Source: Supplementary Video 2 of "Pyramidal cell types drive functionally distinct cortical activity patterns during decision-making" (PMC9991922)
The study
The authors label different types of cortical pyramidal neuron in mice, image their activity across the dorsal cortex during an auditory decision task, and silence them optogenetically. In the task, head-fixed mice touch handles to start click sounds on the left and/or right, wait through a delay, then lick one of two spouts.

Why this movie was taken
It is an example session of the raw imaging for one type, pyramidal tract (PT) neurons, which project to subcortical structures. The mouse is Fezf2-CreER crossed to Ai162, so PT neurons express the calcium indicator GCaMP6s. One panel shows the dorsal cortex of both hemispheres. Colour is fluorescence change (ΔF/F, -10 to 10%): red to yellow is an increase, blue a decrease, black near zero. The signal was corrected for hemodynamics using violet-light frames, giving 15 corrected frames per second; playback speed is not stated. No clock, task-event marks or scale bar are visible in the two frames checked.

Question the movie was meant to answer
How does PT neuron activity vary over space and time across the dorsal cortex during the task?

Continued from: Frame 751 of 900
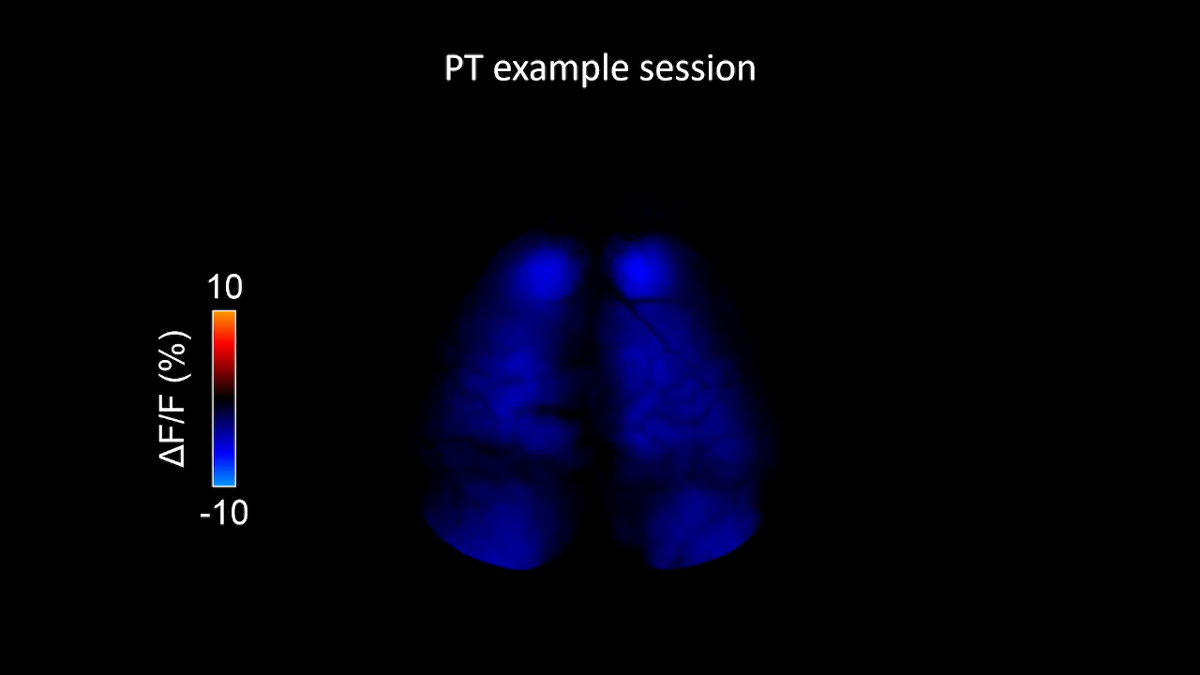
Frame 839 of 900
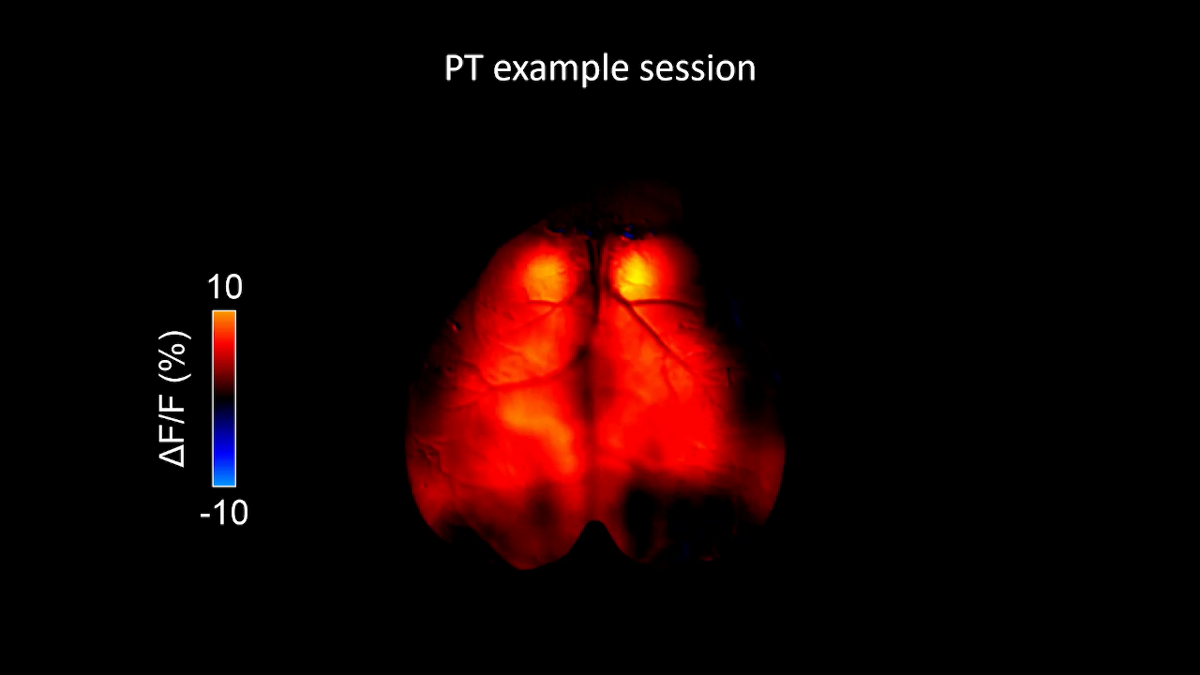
PT neurons first produce a brief midline response, return to a low state, then fire in two frontal–parietal pulses. The earlier recovery culminates in retrosplenial, medial visual and medial frontal cells above baseline on both sides, while anterolateral frontal and lateral areas stay low. This calcium then fades, so I was wrong to treat that recovery as the likely start of a sustained movement-related rise.

Within about ten frames of that low, anterolateral frontal cells turn positive, slightly ahead in one hemisphere, and paired parietal–sensorimotor territories follow within a few frames and overtake them, peaking near 9%. The pulse is short: parietal calcium halves in about six frames and nearly reaches baseline, about as fast as GCaMP6s clears in other mice (PMC4177405) if each frame is one corrected sample, so firing there probably almost stopped. Visual cortex, weakly active in the pulse, drops below baseline. The midline trough during it follows the venous sinus and is probably vascular.

Retrosplenial and frontal cells already climb as the parietal cells fall, and all then join a second, frontally stronger rise, in which both frontal foci reach the top of the range. Visual cortex partly recovers, lagging most in the hemisphere with the slightly stronger frontal focus.

Movement with touch feedback, perhaps repeated handle contact or licking, fits both pulses, and arousal may broaden them. Sharp vessel and frontal-margin edges suggest brain motion. Signal ahead of the cortex hints at a small offset, too weak to explain the focal rises. Unlike the earlier sequences, frontal activation here need not wait for parietal activity to fade.

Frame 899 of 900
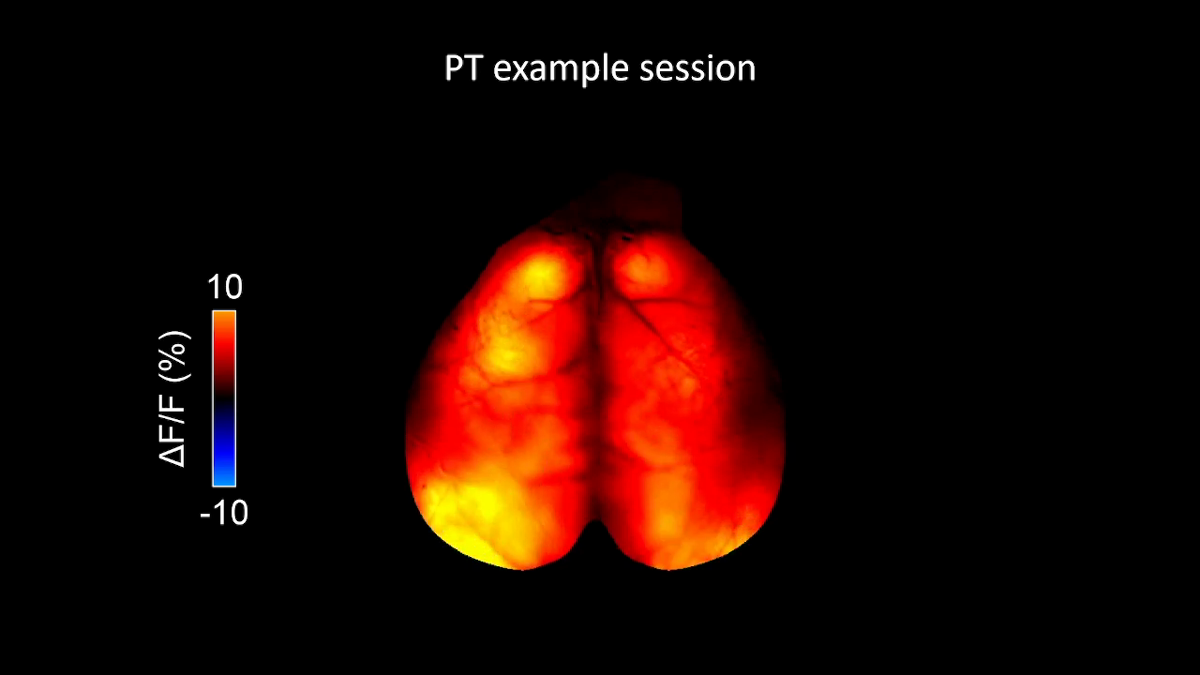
PT neurons carry the frontal-parietal surge to a peak, partly lose drive, then begin a second burst dominated by visual cortex. Paired parietal-sensorimotor territories exceed the displayed range and fade while visual cortex, the laggard earlier, rises on both sides. Visual cells near the rear then brighten even as most other areas dim, so this is probably a separate input, not a fading remnant of the surge.

In the final ten frames, visual, anterolateral frontal and sensorimotor cells surge together in the hemisphere where the frontal focus was initially weaker; the opposite visual cortex joins more weakly, mainly in a medial strip and along its rear edge. Broad movement or arousal drive plus uneven visual input could explain this, with licking or limb use recruiting the anterior foci. Parietal cells remain above baseline, so the parietal silence in my proposed trial pattern does not recur here. The retrosplenial-midline dip between bursts may include residual blood-volume change.

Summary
Pyramidal tract (PT) neurons carry cortical output to subcortical targets. GCaMP6s reports their pooled calcium, probably from many dendritic tufts and deeper cell bodies, and smooths brief firing. Times are frame numbers because playback speed is unknown.

Activity began in retrosplenial, visual and one side's medial frontal cortex (frame 1), faded, rose broadly (43-49), then broke into regional bursts in sensorimotor, parietal, posterior and frontal areas (to 233), with a brief shared dip near 191. By 269 mainly anterolateral frontal cells stayed active. An abrupt switch at 269-271 is probably a trial join. A long low state followed, then a sensorimotor-parietal burst (from 405), a frontal-midline state (523) and a one-sided frontal-sensorimotor surge (541) that decayed to frontal activity (595). After another probable join (595-597), visual cortex fired while the rest stayed low (607 to about 680), a midline response passed (about 767), and frontal-parietal cells fired in a short pulse (about 817) and a second, larger rise (839-870) before a visual-frontal burst (899). Movement, touch and arousal are plausible drives, but none was observed.

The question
The movie answers this partly. It shows clearly that PT activity varies in space and time: regions combine and separate, and similar areas recur in different mixtures. Frame 1 is retrosplenial-visual, 269 anterolateral frontal, 413 sensorimotor, 523 frontal-midline with quiet parietal cores, and 721 low after a visual burst. Broad shared rises (49, 899), dips (191) and lows (597) lie beneath these patterns, and the hemispheres often differ. Posterior activity preceded frontal dominance in the first two probable trials, but in the third frontal and parietal cells rose almost together, frontal very slightly first (805). The study's pan-neuronal and IT example sessions also show abrupt jumps and shifting regional patterns, so the jumps are not peculiar to PT neurons. Without event marks I cannot link patterns to clicks, delay or licks, and one session cannot show what is typical or specific to PT neurons.

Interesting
1. Anterolateral frontal PT cells outlast other areas before both probable joins (233-269, 567-595), and the two end states have closely matching maps (spatial correlation 0.88). This could reflect holding a choice, licking or a slow decline from a higher start. The pattern is clear but its meaning uncertain. Aligning many trials to delay and lick times, with tongue video and spike recordings, would separate these.

2. Visual PT cells burst more strongly in one hemisphere while sensorimotor and frontal cells stay low (607 to about 680), and a visual burst favouring the same hemisphere recurs near 899. Uneven visual input or eye movement could drive them. I am confident of the imbalance, not its cause; eye tracking and repeating the task in darkness would test it.

3. Parietal cores fall below baseline while neighbouring retrosplenial and frontal cells stay active (233, 523), yet they can surge strongly. Withdrawn input or local inhibition could explain this; residual blood-volume signal is a weaker possibility. I am moderately sure it is neural. Two-photon imaging of PT cells and inhibitory interneurons there would distinguish these explanations.

